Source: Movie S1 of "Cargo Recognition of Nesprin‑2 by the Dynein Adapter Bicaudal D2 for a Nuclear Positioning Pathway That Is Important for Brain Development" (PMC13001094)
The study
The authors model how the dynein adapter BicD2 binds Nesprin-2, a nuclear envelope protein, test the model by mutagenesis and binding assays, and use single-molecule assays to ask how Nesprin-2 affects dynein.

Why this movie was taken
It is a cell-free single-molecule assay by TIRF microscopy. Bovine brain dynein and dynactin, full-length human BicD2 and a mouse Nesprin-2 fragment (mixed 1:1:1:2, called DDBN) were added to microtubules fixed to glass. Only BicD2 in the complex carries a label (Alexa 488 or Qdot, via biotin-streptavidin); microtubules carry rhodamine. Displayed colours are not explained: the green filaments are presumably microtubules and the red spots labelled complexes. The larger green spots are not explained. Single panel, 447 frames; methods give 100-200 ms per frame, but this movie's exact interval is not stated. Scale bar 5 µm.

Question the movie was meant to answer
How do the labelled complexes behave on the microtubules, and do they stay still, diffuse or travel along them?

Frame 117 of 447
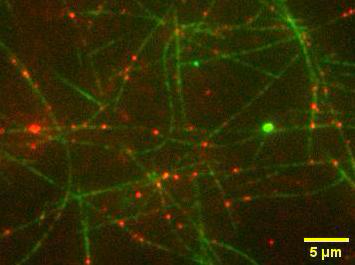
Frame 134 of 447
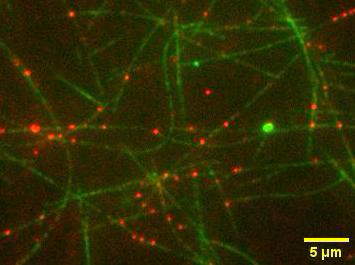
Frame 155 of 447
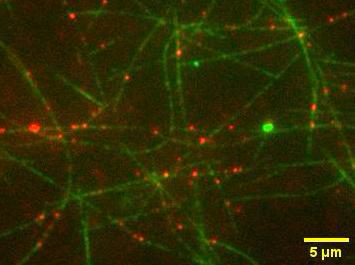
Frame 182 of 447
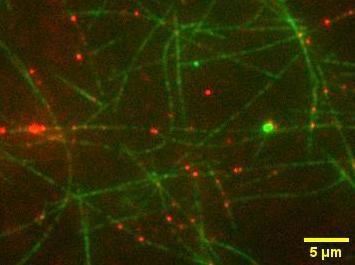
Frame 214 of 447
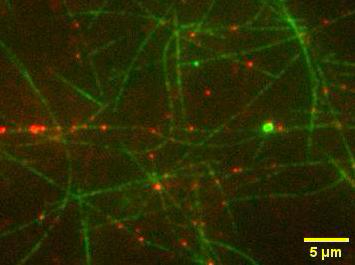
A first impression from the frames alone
A row of complexes bows sideways off its microtubule image and then vanishes together, as if the real microtubule had bent and peeled from the glass. In earlier frames (for example 115-155), BicD2 spots on this filament lie on or close to the drawn microtubule. At frame 182 two spots lie clearly to one side. At frame 192 four or so form a smooth line roughly 0.5-1 µm off it by eye, with the middle spots farthest away. By frame 204 the row is gone. Smaller offsets to the same side appear around frames 102 and 128. Complexes bound independently should not shift sideways as an ordered row. If the microtubule image is a single still, as the notes suspect, the labelled complexes are the only live reporters of filament shape. The inference is that a loosely attached stretch swung out and left the TIRF field, carrying its complexes. The notes read this pair as blinking or rebinding. Lifting microtubules could then explain part of the occupancy fall and of the apparent turnover, and some small shifts may be filament motion rather than motor motion. A second, dim microtubule landing alongside is the main alternative.

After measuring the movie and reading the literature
Microtubules sway sideways beneath their frozen picture
The microtubule picture in this movie is one frozen image, and the glowing motor complexes show that on 2 of 10 testable filaments the real microtubule moved sideways by roughly 0.1 to 1 micrometre; whether it then left the glass is not shown.

The strongest part of the first reader's inference cannot be tested: the file has no live microtubule channel. The green image neither bleaches nor moves in 447 frames and varies only by compression noise. It is a still, so only the labelled complexes can report where filaments are.

They report motion on the upper-left filament. Two neighbouring complexes move from about 0-1 px off the drawn axis near frame 100 to 8-10 px by frames 188-192, roughly 1 µm, while hardly moving along it during the late swing. At frame 192 the offsets are 8.1, 10.4 and 9.0 px with a lower spot nearer in: a bow. Smaller excursions around frames 100-140 are real and reverse, unlike a second microtubule landing alongside.

The decisive test is whether neighbours take the same sideways steps. They do on this filament (r=0.65, p=0.0024; another pair r=0.46, p=0.0007) and in all three pairs on a second, near-vertical filament (r=0.37-0.55, p<=0.0002), with no shared steps along the filament. On six filaments without a common shift, 0 of 13 pair-windows show it. Overall, correlated steps occur on 4 of 10 testable filaments, with a large common shift on 2 of 10. Fixed glass spots exclude stage drift. Movie S2 is too crowded to test.

Several results cut against the fuller story. Some pairs are weakly correlated. Only three of five tracked spots vanish together on the first filament, and on the second the losses are staggered. The drawn axis stays nearly empty after frame 213, but so do filaments that never swung, so emptiness does not show lifting. Joint flicker and near-joint loss still suggest a change of height, but dissociation, bleaching or breakage remain open. That peeling explains the fall in occupancy is not supported.

Seen: shared sideways motion of complexes on two filaments whose picture is frozen. Inferred: a loosely anchored microtubule. Untested: lifting, and the force.

The source paper describes surface-immobilized microtubules and does not report this in the passages, figures (6-8) or movie legends I read. Nearest known work lets loose shafts fluctuate and break by design; bending under surface motors is also established. This is an ordinary mechanical event, useful as a caution when runs are followed along a still overlay. Its effect on the published numbers was not measured.

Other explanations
For the sideways motion:
1. Second microtubule landing alongside: about 3%. Spots slide continuously at fixed axial positions and early excursions reverse.
2. Independent blinking or rebinding: about 2%. Steps are correlated on both moving filaments and in 0 of 13 control pair-windows.
3. Stage or channel drift: <2%. Fixed spots and control filaments.
4. Compression or overlay artefact: <1%. The still overlay misleads, but red spots move; bleed of the still into red was subtracted in checks.

For the final loss:
5. Lifting or release with bound complexes: about 50%.
6. Breakage or depolymerisation: about 20%. Paclitaxel in the buffer argues against simple depolymerisation.
7. Complexes dissociating or bleaching, as on filaments that never swung: about 30%. Raised after the control in a check.

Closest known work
Nearest opened: PMC7611741. Motors walking on microtubules whose shafts were deliberately left unattached can break them, and tubulin spots were accepted only if they followed the lattice's lateral fluctuations. Same: bound spots that move sideways with a loose filament. Different: capped GDP lattice, filaments imaged live, anchoring loose by design.

PMC9719553 (opened): pinned paclitaxel microtubules on active kinesin bend, then break. PMC13159159 (opened): kinesin-driven buckling damages and breaks microtubules. Both differ in having active surface motors and live filaments.

PMC8956292 (opened): same assay family with Nup358 and rigor kinesin; passages read do not mention filament motion. PMC11669854 (opened): landing rate is divided by microtubule length; passages found concern motors detaching.

Abstract only: PMC12056559, PMC9232216.

Left as new: only that in this movie nominally rigor-anchored filaments move under a still overlay, read out by the complexes.

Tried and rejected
Emptiness of the drawn axis after the swing as proof of lifting: rejected, control filaments empty too.

Off-ridge census (5% to 15-17%): fixed spots and noise gain share as others are lost.

Automatic long-track displacement in S1 and S2: false hits at crossings and from linking neighbours.

Kymographs of 18 filaments suggested more swings (Vleft, diagUL, diagR, diagDL2); crops show mainly single spots or junctions, and diagUL pairs show no shared steps. Not counted.

Lower-left filament: its two spots are lost at frames 102-103 with correlated steps but only a 0.5 px shift; suggestive of loosening, not a swing.

Share of the occupancy fall due to peeling: not measured.

